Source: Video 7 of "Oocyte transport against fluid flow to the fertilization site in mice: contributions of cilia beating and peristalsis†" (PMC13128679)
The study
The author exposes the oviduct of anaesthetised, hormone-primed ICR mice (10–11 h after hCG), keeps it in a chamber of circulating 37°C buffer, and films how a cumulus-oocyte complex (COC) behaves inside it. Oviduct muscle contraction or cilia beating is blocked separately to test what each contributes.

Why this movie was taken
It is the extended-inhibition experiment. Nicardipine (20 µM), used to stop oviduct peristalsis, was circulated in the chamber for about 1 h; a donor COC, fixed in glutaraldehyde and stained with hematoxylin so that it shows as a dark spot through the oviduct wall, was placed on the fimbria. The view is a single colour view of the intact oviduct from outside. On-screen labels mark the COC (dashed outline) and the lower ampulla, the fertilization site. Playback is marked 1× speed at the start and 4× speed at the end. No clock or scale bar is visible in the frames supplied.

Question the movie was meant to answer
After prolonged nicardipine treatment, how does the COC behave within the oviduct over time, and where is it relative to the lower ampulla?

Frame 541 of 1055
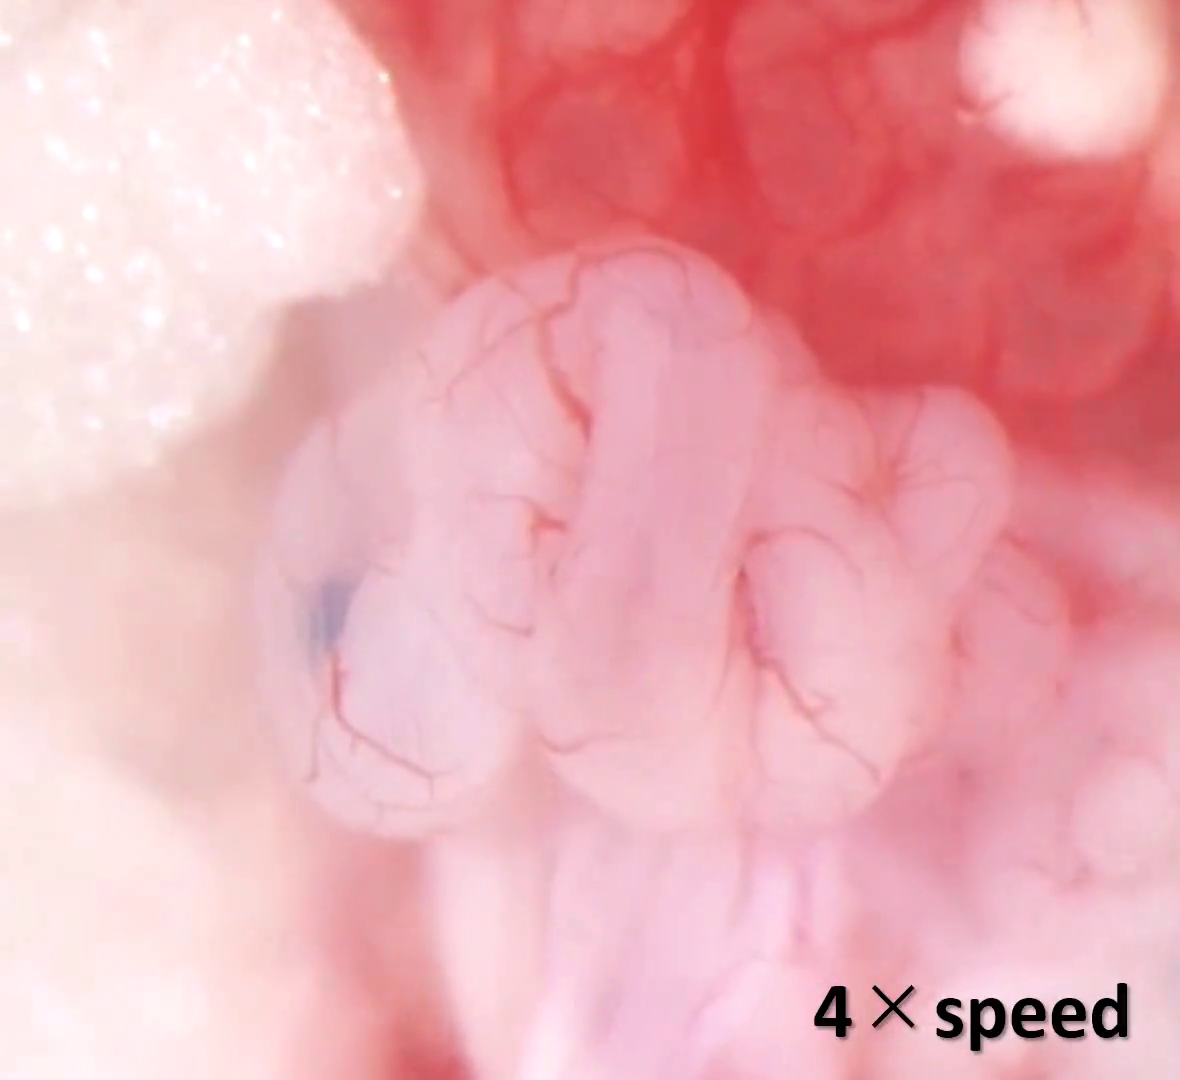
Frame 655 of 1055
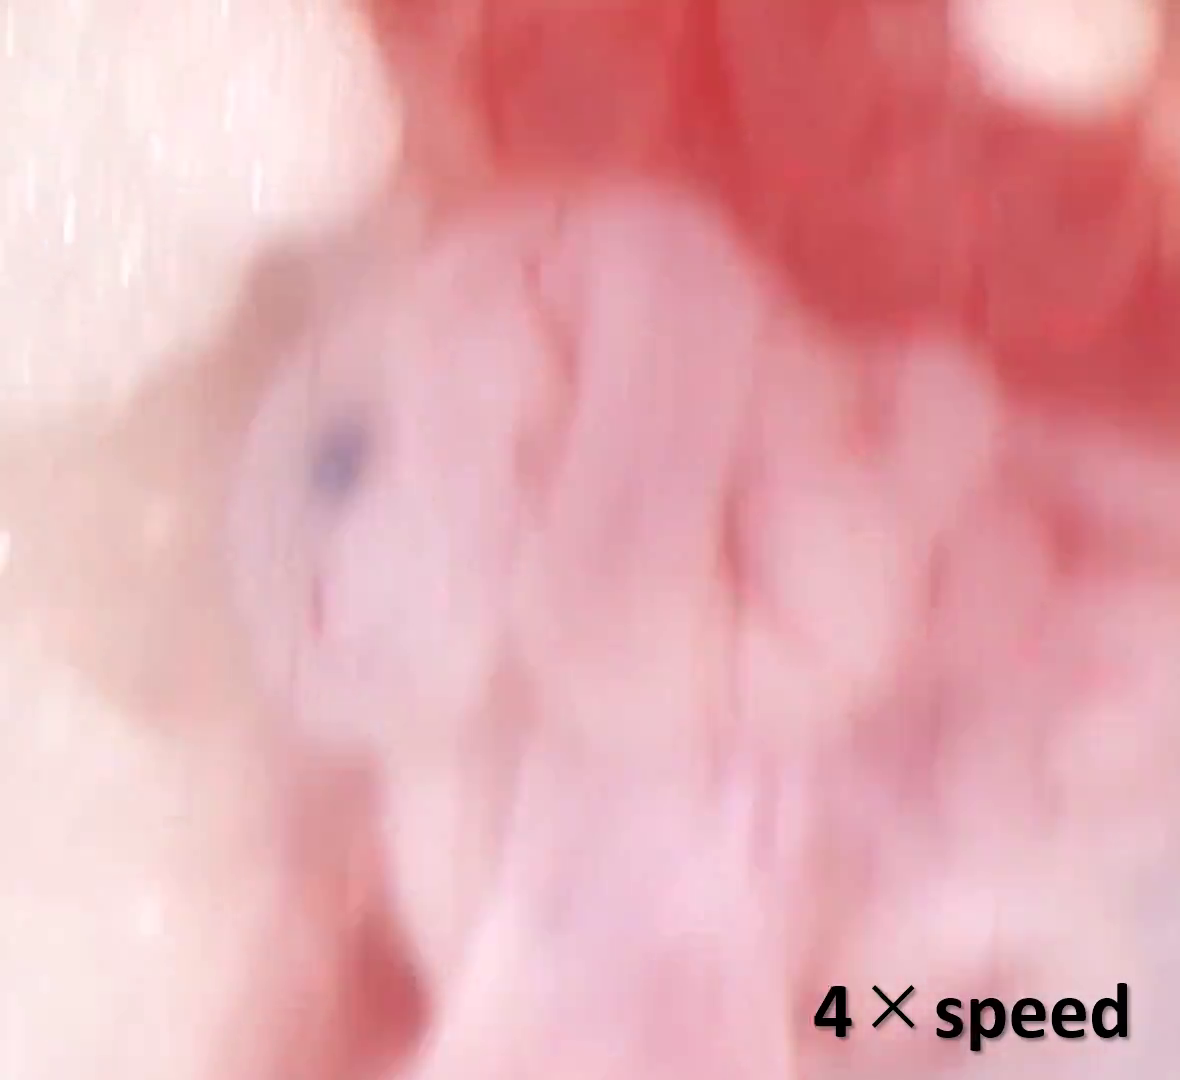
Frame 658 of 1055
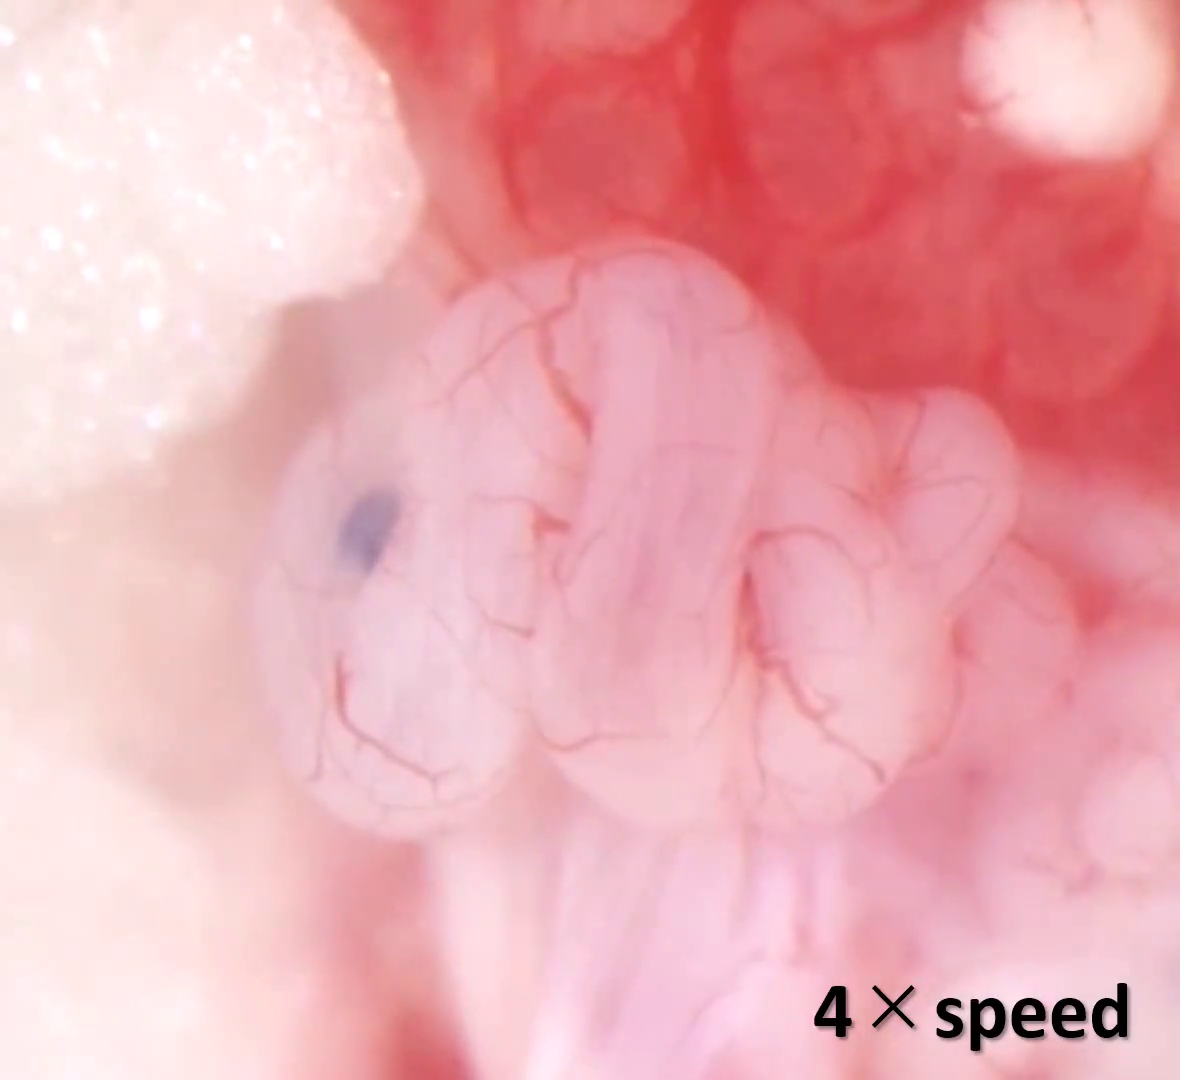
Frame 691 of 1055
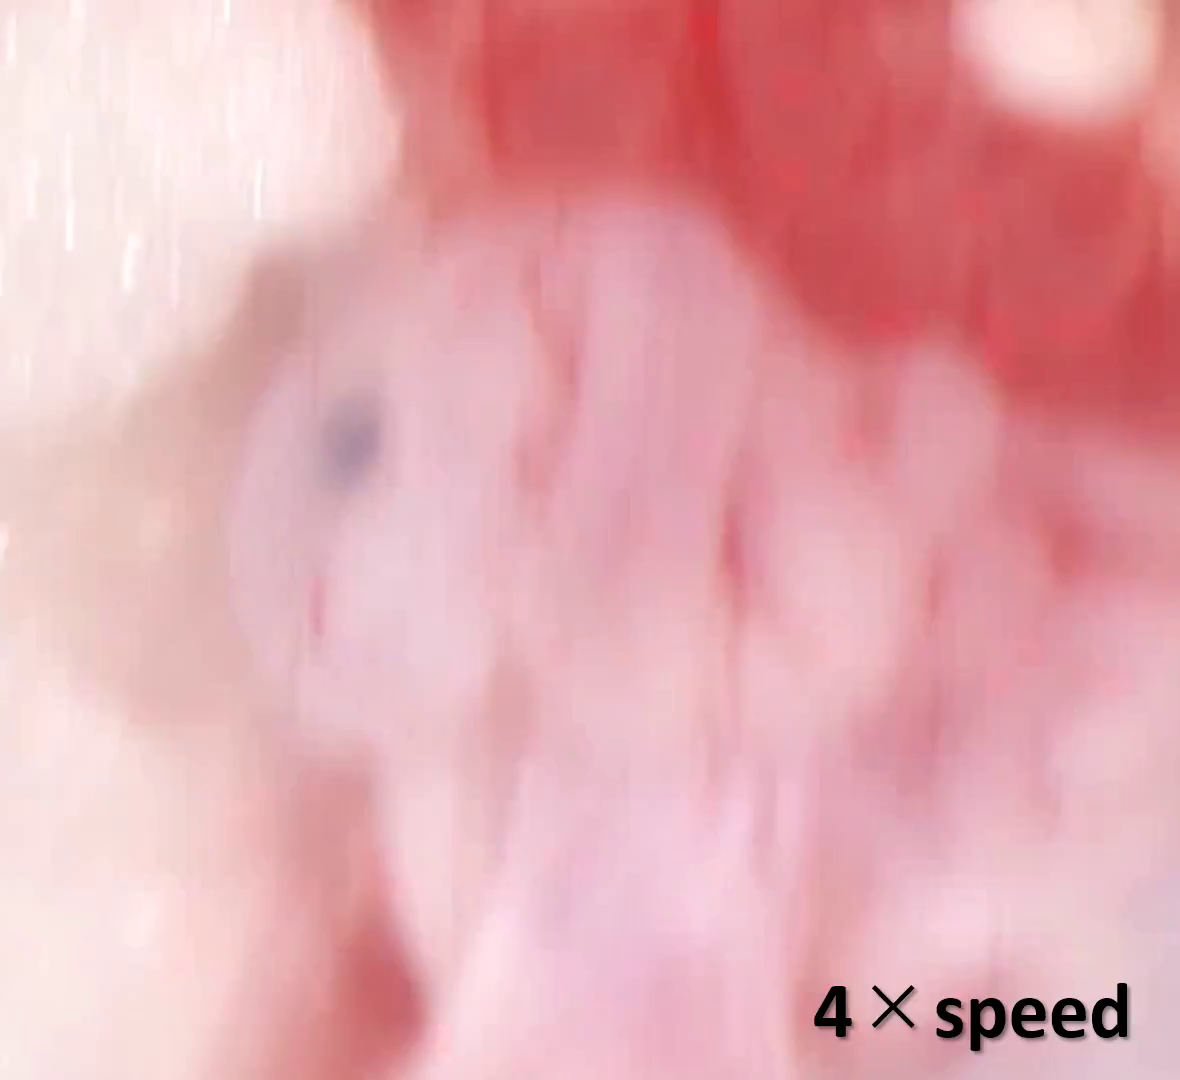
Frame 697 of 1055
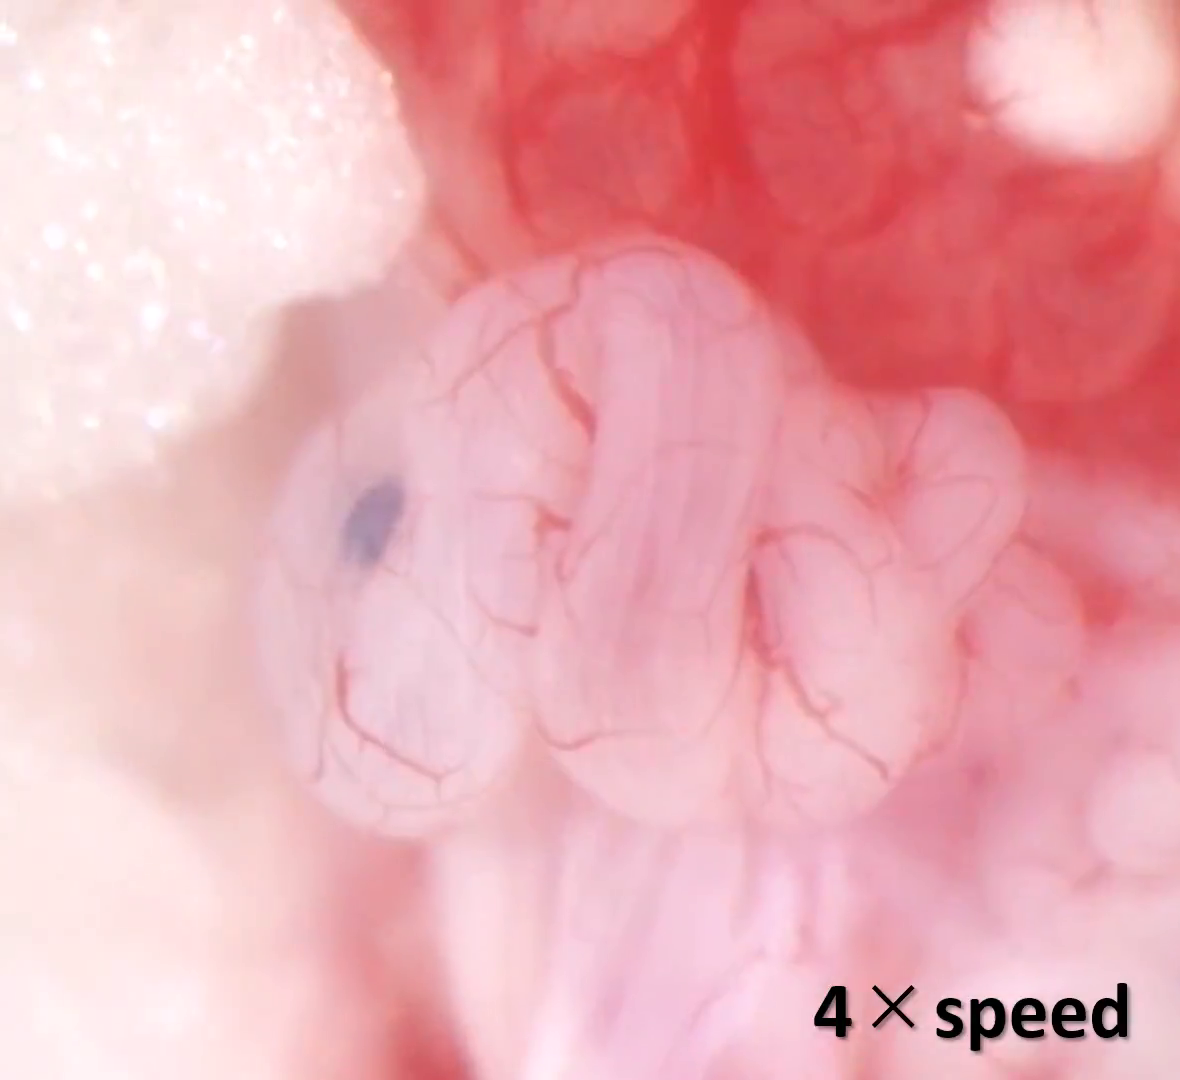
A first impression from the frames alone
The COC retreats by more than its own length with no visible peristalsis. The COC goes from touching the branched vessel (572) to a clear gap (658), and is still well back at 723. The notes record the slide continuing in quiet frames between whole-organ jolts, with no constriction ring. Ciliary beat toward the uterus does not by itself explain a reversal this large. Inference: after an hour without muscle, luminal fluid may build up and flow back toward the ovary. Alternatives are recoil from mucosal folds, weak contraction in a segment out of view sending fluid pulses, or loss of ciliary contact. The luminal path is not traced, so calling motion toward the vessel 'forward' is also an inference.

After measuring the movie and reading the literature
Egg drifts backward in muscle-blocked, fluid-swollen oviduct
In one film of an oviduct whose muscle had been blocked for about an hour, a stained egg cluster slid back about two of its own lengths and then came forward again with no squeezing seen nearby; the paper's own position graph already contains this dip, although the text read does not mention it.

What is missing comes first: nothing in these files shows fluid moving in this oviduct, so the proposed backflow cannot be tested, and everything below rests on one egg cluster in one animal.

The retreat itself is real. With the tissue registered on the branched vessel, and again on the lower ampulla, the cluster goes back 152 pixels between frames 561 and 721, about two of its own lengths. The landmarks agree within 2 pixels. It then returns, goes as far forward as before at 959, and retreats again by 79 pixels, about one length. So one of two retreats is as large as the first reader said.

No large squeeze is seen nearby. Wall patches shift by a median of 1.4-2.8 pixels across the first retreat and return, against 2.8-7.3 in the film with active peristalsis; but the ranges touch, and frame 959 of the main film reads 5.7. A weak or distant contraction stays possible. The jolts, probably breaths, are not cleared either. The first retreat runs almost equally fast between them, yet the second occurs mostly across them, and over the whole 4x part they net backward, a bias that could be chance (p=0.09).

In the short-nicardipine film, one cluster of one travels about 545 pixels and never goes back more than 1.6, by a measure that finds an inserted reversal. Blocking muscle is thus not enough by itself in that animal; whether the hour made the difference needs more films.

The paper's account fits in part. After an hour the oviduct holds 50% more fluid, is dilated, and touches about half of the cluster's surface, and drainage let progress resume, data not shown. Poor ciliary grip would let the cluster slide either way. Two things speak against the simple version. This cluster stays elongated, with an aspect ratio near 0.5 like the paper's controls and not near 0.88 like its treated group, though my outline may be partly hidden. And in normal oviducts ink passes the cluster toward the ovary without moving it.

The dip is already in print. Fig 5C was drawn from this video, and at 25 frames per second my trace matches its peak, trough, plateau and second peak; its fall confirms that the cluster is moving away from the lower ampulla. The text read does not describe it, and no supplement plots it. A balance of cilia against ovary-ward fluid is a published model for another part of the tube. What remains is a small refinement: in this film the cluster wanders instead of merely stalling. Beads or ink in the swollen oviduct, before and after drainage, would show why.

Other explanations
1. Landmark or camera motion: excluded; two landmarks agree within 2 px.
2. Breathing jolts or slow pressure sloshing: FOR, jolt gaps net backward overall and carry most of the second retreat (p=0.09). AGAINST, the first retreat runs at nearly the same rate between jolts; the COC also goes forward across jolts in the returns (+41 px, 723-783). About 20% as main driver, more as a contributor.
3. Contraction out of view or too weak to detect: FOR, partial view, overlapping wall measures, error bar at 10 min in Fig 4A. AGAINST, swings last 26 s and forward peaks are about 64 s apart, unlike the 10-20 s pendulum. About 20%.
4. Recirculating ciliary currents or patchy fold contact without net backflow: fits both directions; untested. About 30%, overlaps with the main account.
5. Fold recoil: unlikely for a 26 s, two-length slide. About 5%.
6. Depth change mimicking retreat: AGAINST, the COC passes through all intermediate positions with the wall in focus. About 3%.
Shares overlap and are judgements.

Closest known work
PMC13128679 (opened): same movie, same curve, in Fig 5C; it offers swelling and lost contact as the reason for failed progress. Left as new: only naming the backward leg, its size (about 2 COC lengths), and the lack of reversal in 1 of 1 short-nicardipine film.
PMC7902839, Bianchi 2021 (opened by keyword): nearest other paper; COC arrest at the ampullary-isthmic junction as a balance of uterus-ward cilia and ovary-ward fluid. Same force balance; differs in place and cause (Adgrd1). It also cites earlier work that nicardipine left fluid flow rate unchanged. No backward COC slide in the passages read.
PMC4538602: search hit only, not opened. Hino and Yanagimachi, Dixon et al., Halbert et al.: known only through citations.

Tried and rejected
First tracking scripts failed or picked up background blueness; replaced in a check. Peak-blue tracking of movies 1 and 5 locked onto labels or background, not used. Coil-edge tracking too noisy. First movie-4 reversal test used its own smoothed track and favoured monotonic motion; replaced by a fixed path with an inserted reversal, though that path was drawn from the same track. 30 fps rejected because the movie would end at 99 s with the trough at 55 s. My first draft called jolts not the motor; the net jolt bias made me soften that. It also omitted the COC shape, which goes against lost contact. Searches gave no closer match.

